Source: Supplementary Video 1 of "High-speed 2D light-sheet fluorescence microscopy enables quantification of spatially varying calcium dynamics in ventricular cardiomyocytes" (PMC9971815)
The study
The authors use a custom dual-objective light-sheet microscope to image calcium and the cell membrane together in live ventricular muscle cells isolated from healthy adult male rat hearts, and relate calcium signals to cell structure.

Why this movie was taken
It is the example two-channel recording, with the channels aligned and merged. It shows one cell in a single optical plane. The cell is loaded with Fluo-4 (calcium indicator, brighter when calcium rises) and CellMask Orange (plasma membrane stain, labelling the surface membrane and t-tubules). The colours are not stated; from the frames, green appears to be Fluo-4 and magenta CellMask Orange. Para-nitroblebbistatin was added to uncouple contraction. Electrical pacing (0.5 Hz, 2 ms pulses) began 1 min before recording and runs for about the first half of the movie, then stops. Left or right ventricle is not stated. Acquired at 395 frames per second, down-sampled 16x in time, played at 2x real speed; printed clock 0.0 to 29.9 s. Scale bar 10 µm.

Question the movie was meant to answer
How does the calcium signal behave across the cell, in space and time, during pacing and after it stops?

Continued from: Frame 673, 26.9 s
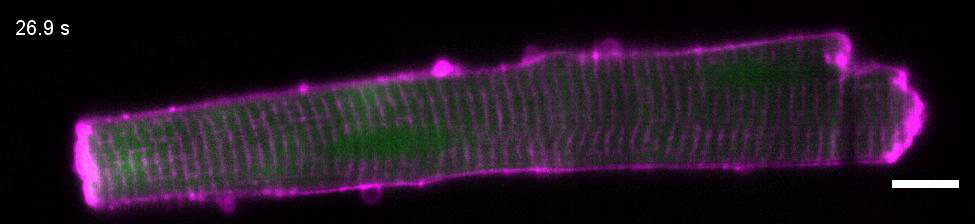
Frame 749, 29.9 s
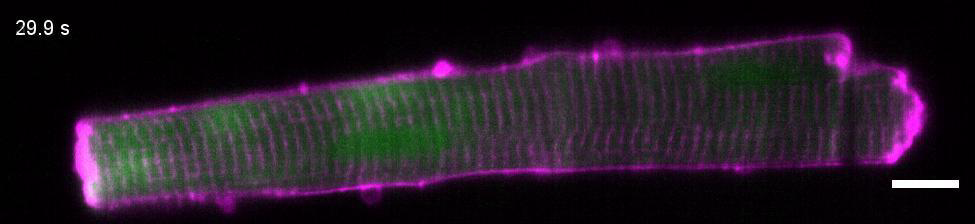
The resting myocyte ends the recording with sustained calcium release over more of the half toward the straight end, while the far half shows only brief sparks, for example at 27.0 and 27.3 s, so no electrically driven beat has returned. Release on the nearer nucleus's surface-facing flank persists, and the separate site off that nucleus's inner tip is active again by about 27.6 s; both remain raised through 29.9 s. That nucleus brightens too, probably filling from its surroundings, while the far nucleus stays dim.

Fluo-4 just inside the straight end steps up at about 28.1 s, surges at 28.9-29.1 s over several t-tubule rows, then begins to fade by 29.7 s. From about 29.5 s a patch lights up near the surface between that end and the nucleus, and it broadens by 29.9 s. The cytosol separating it from the end stays dimmer, and a spark had already flashed there at 27.0 s, so an established release site firing again is at least as likely as relay.

Pacing thus gave near-synchronous beats; rest leaves asynchronous release that is brief in the far half and sustained in this one. Persistent calcium load or sensitised ryanodine receptors here could sustain it, perhaps from isolation damage, though the movie cannot separate these causes.

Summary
In this rat ventricular myocyte, t-tubules spaced about one sarcomere apart (1.9 µm) probably carry each action potential inward and trigger sarcoplasmic reticulum release almost everywhere together. Eight whole-cell Fluo-4 transients began about every 2 s, from roughly 0.3 to 14.1 s. Each rose within about 0.1-0.2 s and fell over more than 1 s, as SERCA and the sodium-calcium exchanger probably cleared calcium. Both nuclei peaked later than the cytosol and faded more slowly.

Sparks about 3-4 µm across also occurred between beats in both halves, for example at 1.8, 4.0, 9.6, 11.6 and 15.2 s, and longer local releases arose just inside the straight end (5.5 s) and off the nearer nucleus's inner tip (7.8-8.1 s). After the beat due near 16.1 s failed to come, no whole-cell transient returned. Cytosol and nuclei fell below the levels reached between beats, and sparks continued. From about 20.3 s the straight end stayed raised, and from 23.4 s several fixed sites around the nearer nucleus released calcium for seconds at a time, to 29.9 s. No wave travelled along the cell. The tubule rows barely moved, so contraction was well uncoupled.

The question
During pacing, calcium rises along the whole cell with no resolved wavefront, at the 0.5 Hz rate. The upstroke is patchy at first, both halves rise about threefold, and the nuclei lag (0.3, 2.3 and 12.2-12.4 s). After pacing stops, calcium settles, then rises only locally and asynchronously: brief sparks in both halves (17.9, 21.0 and 21.4 s), and sustained release mostly in the half with the straight end (20.7, 23.4-25 and 26.4-29.9 s). The movie answers the paced and rest patterns clearly for this cell and plane. It only partly answers whether one site triggers the next: the active sites near the nucleus switch on within tenths of a second of each other but stay in place. Raw Fluo-4 is not calcium concentration, and one cell cannot show what is typical or why the halves differ.

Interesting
First, brief sparks are about as frequent in the two halves at rest, but release lasting seconds favours the half with the straight end. Damage at a former cell junction, overloaded stores or sensitised ryanodine receptors could explain this. I am confident of the bias in sustained release, not the cause. Caffeine-evoked store release, a membrane-integrity dye and many cells would help separate these.

Second, the nearer nucleus fills during beats and again at rest when neighbouring cytosol releases calcium, while the far nucleus stays dim. Nuclei may thus integrate local calcium, which could influence gene regulation. In paced rat myocytes, nuclear calcium is thought to follow the cytosol mainly by diffusion through pores, limited by perinuclear SERCA (PMC6373492). I am fairly confident of the coupling. Averaged over beats, the nucleus's middle empties at one rate from edge to edge, which fits slow exit through the envelope. A nuclear-targeted indicator and blockers of ryanodine or IP3 receptors would test the route.

Third, some places release repeatedly, including the flank beside the nearer nucleus, the cytosol off its tip and a spot across from the far nucleus that sparked 1.4 s after two successive beats. Cytosol at that flank, and often beside the far nucleus, is also among the first to brighten in paced beats. Better-coupled or more sensitive junctions are possible; confidence is moderate that the sites recur and low for the cause. Resting-normalised timing maps, then ryanodine receptor and L-type channel staining of the same cell, would test this.

